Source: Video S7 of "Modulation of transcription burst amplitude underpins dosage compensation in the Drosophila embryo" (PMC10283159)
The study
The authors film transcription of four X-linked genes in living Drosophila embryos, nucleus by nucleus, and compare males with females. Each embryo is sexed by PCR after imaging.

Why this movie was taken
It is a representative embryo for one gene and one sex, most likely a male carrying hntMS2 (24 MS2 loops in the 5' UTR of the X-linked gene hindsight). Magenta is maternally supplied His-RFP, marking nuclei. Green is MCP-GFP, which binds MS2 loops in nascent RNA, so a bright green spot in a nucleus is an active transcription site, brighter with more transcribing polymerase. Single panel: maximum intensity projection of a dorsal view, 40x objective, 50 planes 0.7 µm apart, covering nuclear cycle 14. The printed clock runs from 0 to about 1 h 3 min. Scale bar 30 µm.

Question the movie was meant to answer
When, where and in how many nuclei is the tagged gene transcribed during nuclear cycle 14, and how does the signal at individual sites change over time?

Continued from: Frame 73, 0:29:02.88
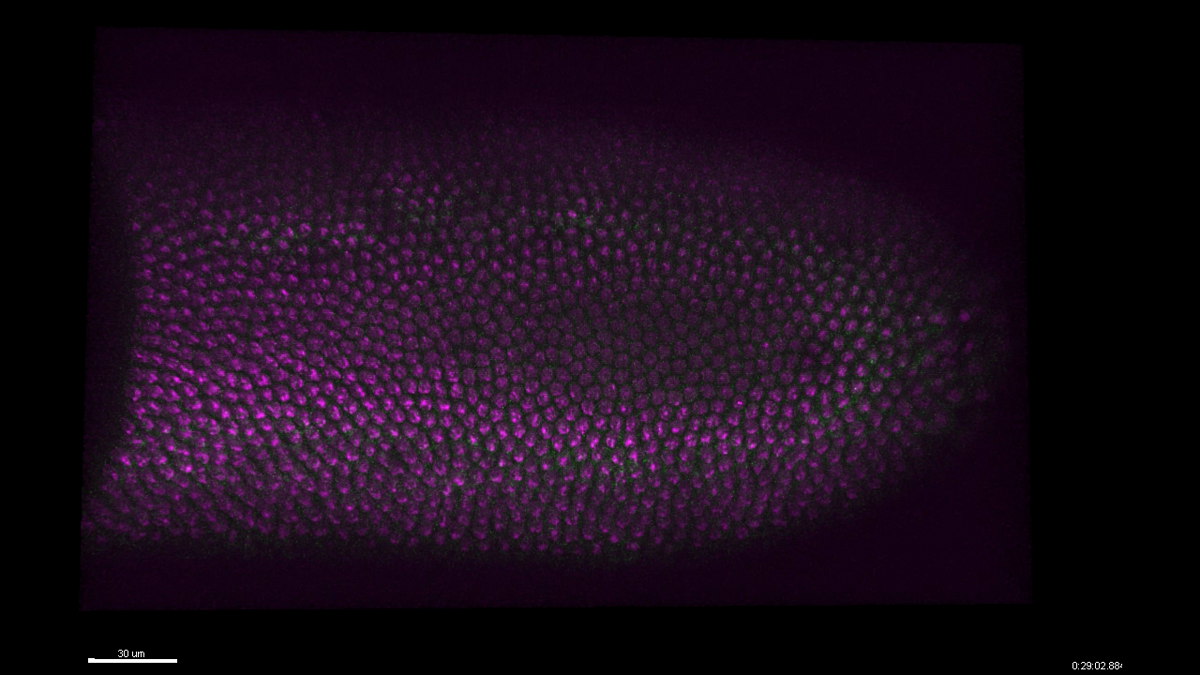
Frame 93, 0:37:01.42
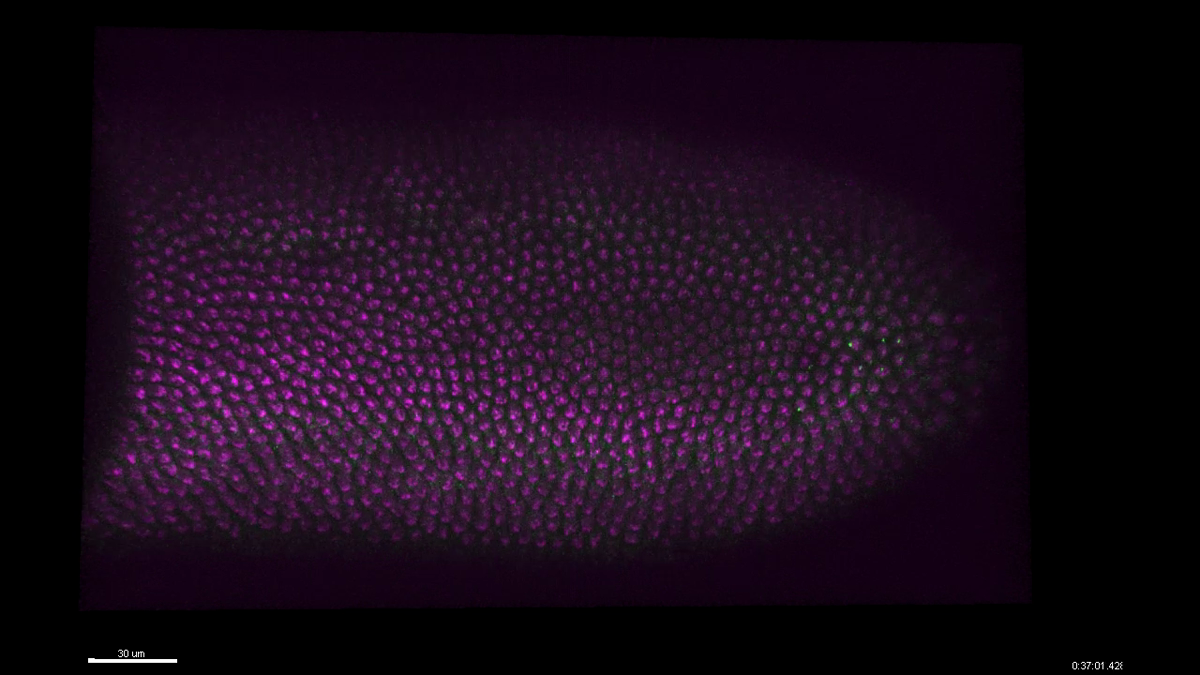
The tagged gene switches on near the curved pole, first in single nuclei and then in a group. The faint site seen at the end of the last interval strengthens to a peak near 31 min and fades by about 33:30. A second nucleus nearer the tip lights from about 30:40 to 35:00. Each lasts around four minutes, longer than a noise speck and consistent with an isolated transcription burst. From about 34:15, some 32 min after anaphase, MCP-GFP sites begin to appear together 35–50 µm from the pole and persist. About five mark this region by 35:50 and eight to ten by 37 min, growing brighter as more polymerases carrying looped RNA presumably load. Neighbouring nuclei therefore cross their activation threshold within minutes of each other.

Most active nuclei have one site, which fits a male but does not prove it. If this is *hindsight* and the pole is posterior, the patch could be the rear of the amnioserosa domain or the posterior midgut primordium, where the gene is also expressed in other work (PMC6945037).

Dorsal nuclei meanwhile gain brighter, more compact His-RFP, shrinking the pale oval, probably through continued lengthening and chromocentre maturation. Weak apical sites there could still be missed.

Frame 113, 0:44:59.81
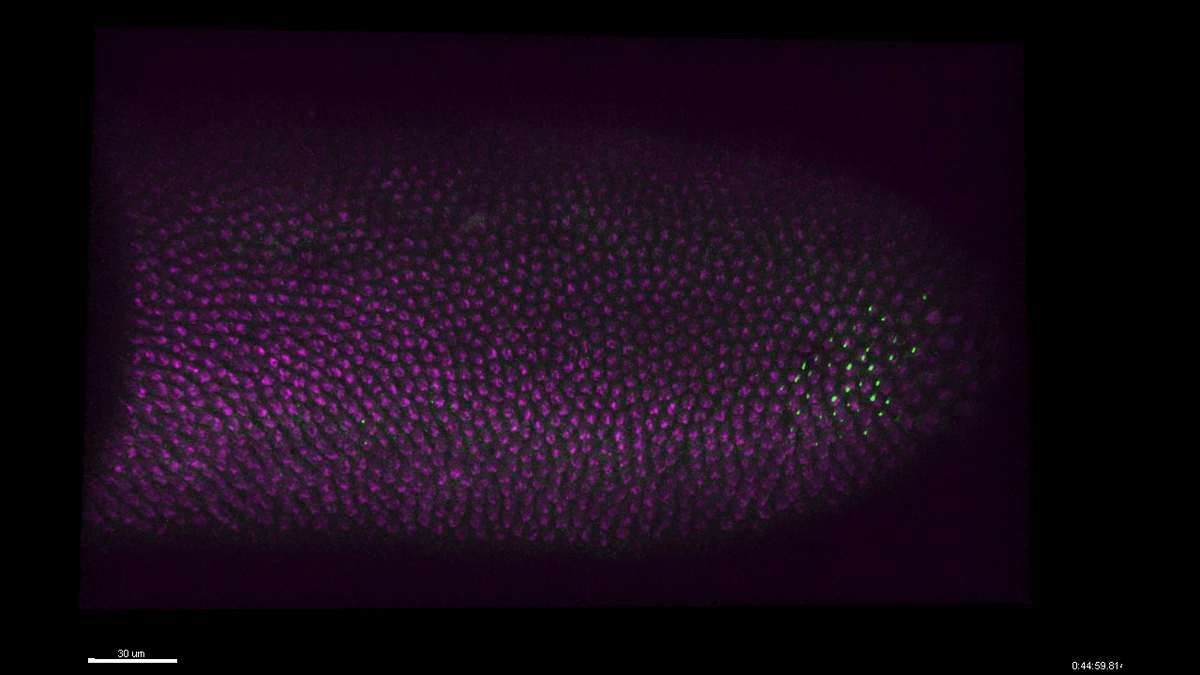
The tagged gene is now clearly on in a patch of cells, or forming cells, near the curved pole, and active nuclei keep accumulating. MCP-GFP sites rise from about ten at 37 min to about 20 by 40 min and about 40 by 45 min, most within a region about 45–50 µm across. Many brighten after 41 min. More polymerases are probably loading at each locus while neighbours cross their activation threshold at different times, so brightness varies widely. Where the first isolated site had gone dark, a site lights again at about 38 min, probably the same locus after several silent minutes. Most nuclei show one site, still compatible with a male.

A handful of dimmer sites also appear about 130–180 µm farther toward the cut-off end. A few from about 39 min fade by 43:24, but one that lights at 41:24 and several from 42:30 onward are still on, so these are transcription sites. Together with a posterior patch, they could be *hindsight*'s first amnioserosa sites. Both groups lie toward the brighter flank, so the embryo may be rolled and my midline, placed along the pale strip, somewhat off.

Nuclei in the polar half creep about 2–2.5 µm toward the cut-off end, while those at that end stay put. In other embryos nuclei also flow from the poles toward the middle before gastrulation (PMC1794437).

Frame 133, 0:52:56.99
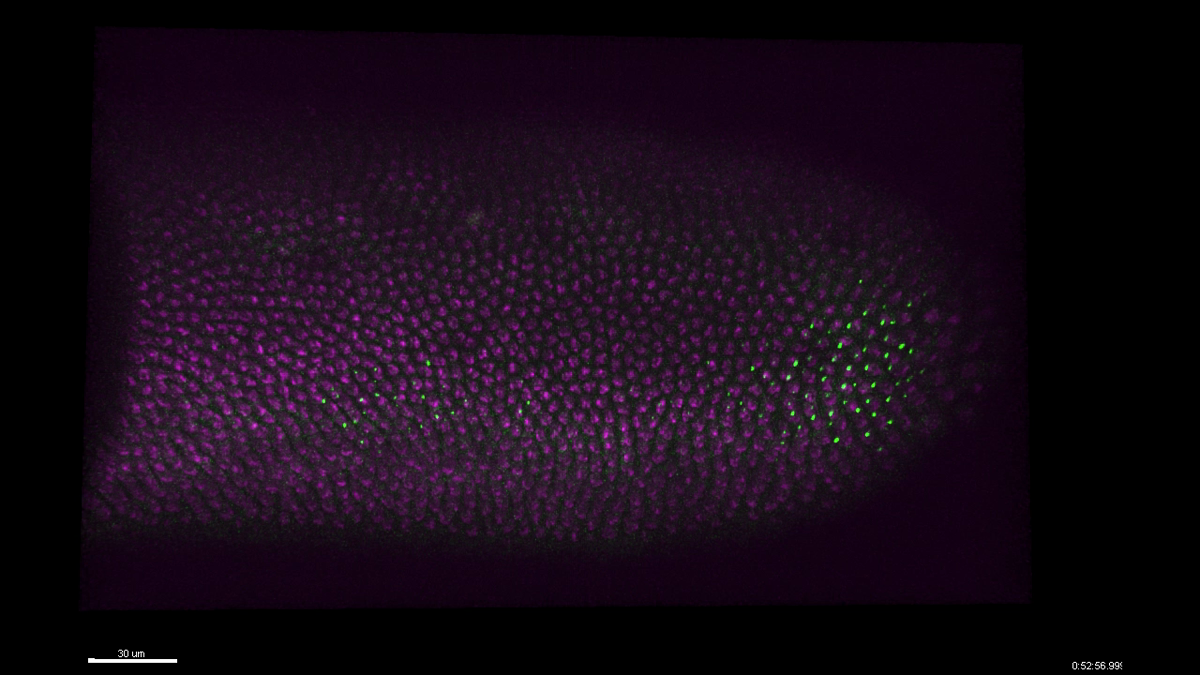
The tagged gene now recruits a second domain, a narrow strip of cells or forming cells along the embryo's long axis. About five MCP-GFP sites are active there at 45 min; numbers climb from about 46:30 to about ten by 48 min, twenty by 50 min and around thirty by 53 min. They span roughly 70 µm by 25–30 µm, only five or six nuclei wide, and many persist for ten minutes or more.

A narrow stripe in line with a polar patch favours *hindsight*, with the stripe as presumptive amnioserosa. Its first lasting sites followed those of the polar patch by about 7 min. Filling near 50 min, about 47 min after anaphase, agrees with the 43–48 min at which half of central *hindsight* nuclei were active in earlier work, where the gene needs peak BMP signalling (PMC7527239). The true midline therefore probably lies 25–30 µm from the pale strip I used.

The polar patch meanwhile grows from about 40 to about 65 sites. From about 50:30 some ten weaker ones light in the gap on its stripe side, several of them lasting. Most active nuclei still show one site.

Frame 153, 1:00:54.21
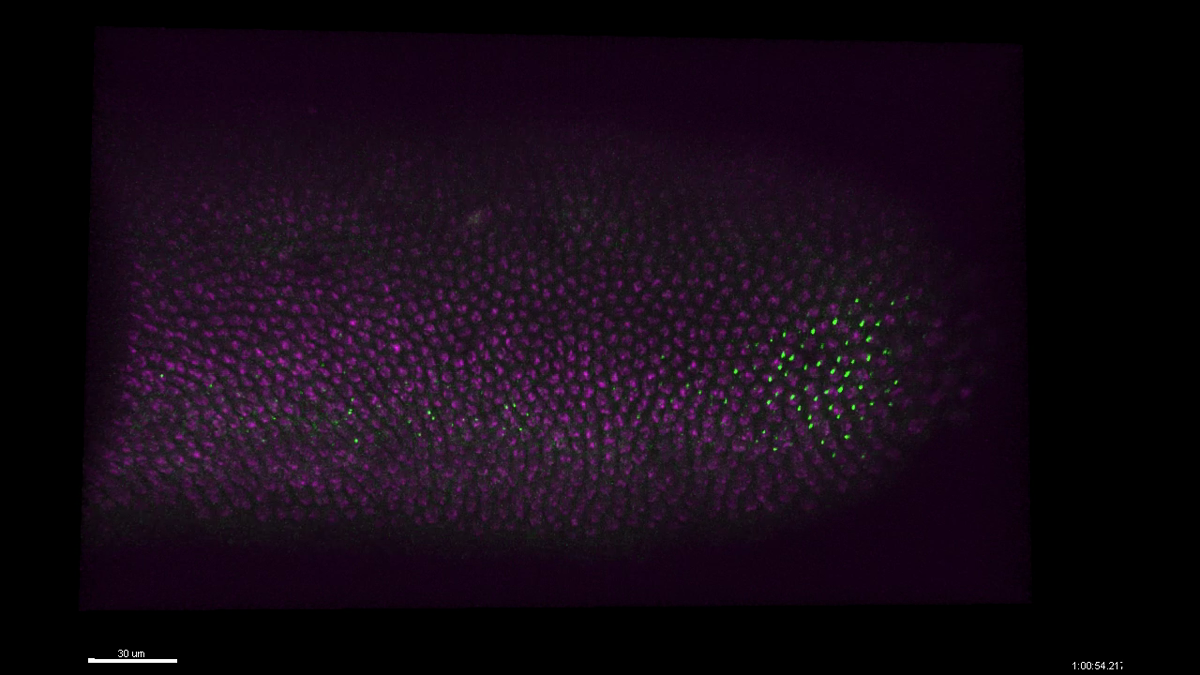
The prospective amnioserosa stripe is still recruiting cells toward the cut-off end while its middle quietens. From about 55–57 min new MCP-GFP sites appear 20–40 µm farther along the axis, with isolated ones beyond by 59–61 min. Over the same time sites in the part that lit first fall by about half, so the total stays near 30–45. Individual loci therefore switch off as others switch on, although slow loss from the stack could contribute. The stripe stays only a few nuclei wide, consistent with a narrow BMP peak limiting *hindsight*. Its sites remain dimmer than the polar ones and fluctuate more, suggesting fewer polymerases per locus and more intermittent bursting.

Between the domains about a dozen sites are now on at any time, many for four minutes or longer. They form a chain reaching some 40 µm from the polar patch, leaving about 30 µm nearly empty beside the stripe.

The polar patch holds about 65 sites and moves 5–6 µm toward the cut-off end. Stripe nuclei move 2–4 µm, those at the cut-off end not at all, and a fixed blob, perhaps on the vitelline envelope, stays still. Such a graded shift means the tissue is deforming, not drifting as a whole. It could be pre-gastrulation nuclear flow (PMC1794437) or the start of posterior plate movement; no furrow is visible. No nuclei visibly divide, and most active ones still show one site.

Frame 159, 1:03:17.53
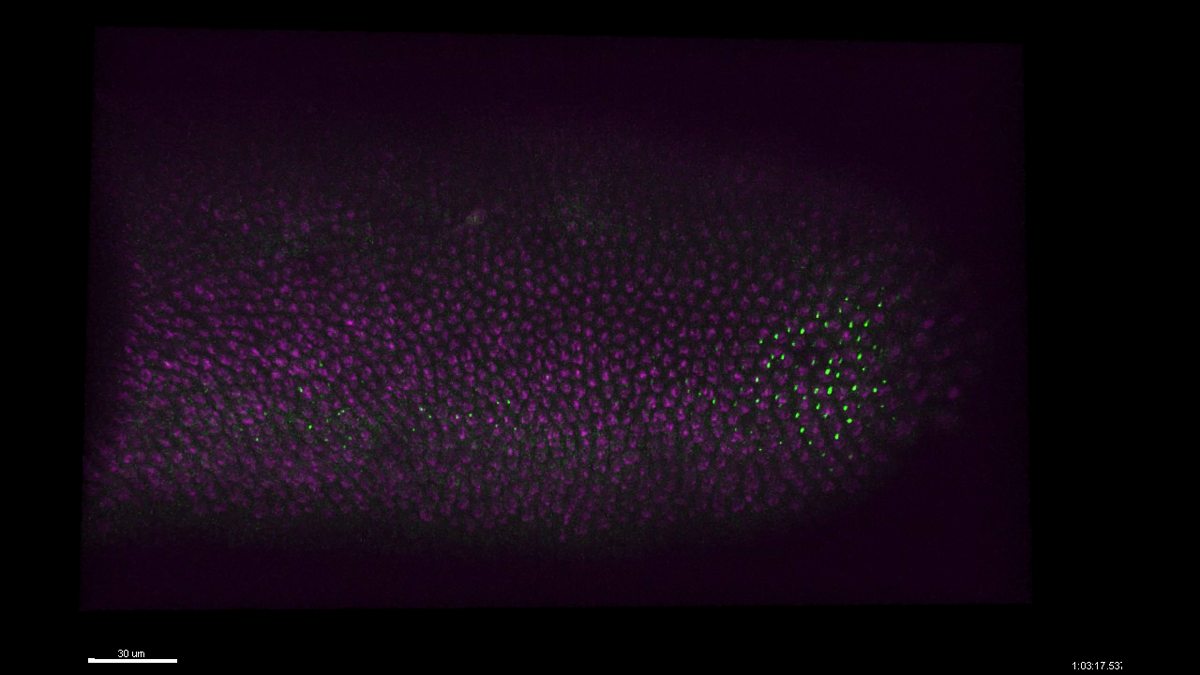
The posterior tissue, if I have the pole right, is now probably starting its gastrulation movement while both *hindsight* domains keep transcribing. Individual MCP-GFP sites in the polar patch travel about 3.5 µm toward the cut-off end in 2.4 min, and the nuclei at the tip follow. That is about 1.5 µm/min, twice the average pace of the preceding eight minutes. Stripe nuclei move only about 1.5–2 µm and those at the cut-off end about 1 µm, while the fixed blob hardly moves, so the dorsal tissue between is being shortened. In other embryos, apical constriction and germ-band extension carry the posterior plate forward, but no furrow shows here, so accelerated pre-gastrulation flow is also possible.

Both domains lose a few detectable sites, and the chain between them thins slightly. Many sites persist for over a minute, whereas the brightest isolated one near the cut-off end fades after about 1:02:30, through burst termination or loss from the stack. The domains have not merged.

Nuclei do not divide. Most active ones still show one site. That is consistent with a male, but a female carrying one tagged copy, or closely paired alleles, would look the same. A companion embryo with the same pattern also shows mostly one site per nucleus, so site number alone does not reveal sex.

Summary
This embryo passes from synchronous syncytial division into nuclear cycle 14, then switches on one zygotic gene locally. The thirteenth mitosis sweeps from the polar half toward the cut-off end between about 1 and 3.5 min, averaging 2–3 µm/s, suiting a Cdk1 activity wave through shared cytoplasm. Surface nuclei and presumed yolk nuclei are then carried together toward the pole and back by about 8 min. Daughter nuclei round up, space out and swell until about 8–9 min, presumably by import and chromatin decondensation. From 17–29 min His-RFP gathers into probable chromocentres. The dorsal nuclei, at first outside the imaged stack, come into view by about 18 min.

MCP-GFP first marks isolated sites near the pole from about 29 min, each lasting around four minutes, then a lasting group from about 34–35 min. That patch grows to about 65 sites by 53 min. A narrow axial stripe gains its first lasting sites at 41–43 min, fills near 50 min and extends toward the cut-off end. This pattern favours *hindsight*, with the stripe as presumptive amnioserosa. By 63 min the polar patch is moving forward, still transcribing, probably at the start of gastrulation.

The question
The movie answers when and where clearly, and how many and how strongly only partly. Lasting groups of sites are absent until about 34–35 min, roughly 32 min after anaphase, although weak apical dorsal sites could have been missed. The polar patch has about 40 sites by 44:59 and about 65 by 52:56, then levels off. The stripe has about 30 by 52:56 and stays near 30–45 as its middle loses sites and its far end gains them. A sparse chain of about a dozen partly bridges the domains. Most visible nuclei are silent. Polar sites brighten after 41 min and mostly outshine stripe sites, which fluctuate more; bursting parameters and absolute output remain unmeasured. One site per active nucleus does not identify the sex: a companion embryo with the same pattern, probably of the other sex, also shows mostly one and reaches a similar polar number. Compensation needs calibrated intensities in both.

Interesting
1. The two domains differ in first lasting onset by about 7 min and in brightness. Separate inputs could explain this, perhaps terminal signalling at the pole and BMP in the stripe. I am confident of the delay, less so of the brightness, because depth differs. Enhancer deletions and *dpp* or *torso* mutants, with depth-corrected imaging, would test it.

2. After anaphase, mid-embryo surface nuclei and presumed yolk nuclei travel together 10–13 µm poleward at about 0.1 µm/s, then reverse; the yolk nuclei return to within 1–2 µm of their start by about 7:48. Nuclei at the pole barely move. Cortical contraction followed by elastic recoil could drive this. The motion is clear; the cause is a guess. Imaging tracer beads with myosin, and inhibiting Rho kinase, would test it.

3. The polar patch shifts 5–6 µm between 53 and 61 min and another 3.5 µm in the last 2.4 min, stripe nuclei about half as far, and the cut-off end little. Transcription therefore continues in tissue that is deforming. Whole-embryo drift is unlikely, but pre-gastrulation nuclear flow (PMC1794437) and early gastrulation are hard to separate without a furrow. Membrane imaging, and *fog* mutants lacking normal posterior invagination, would test it.

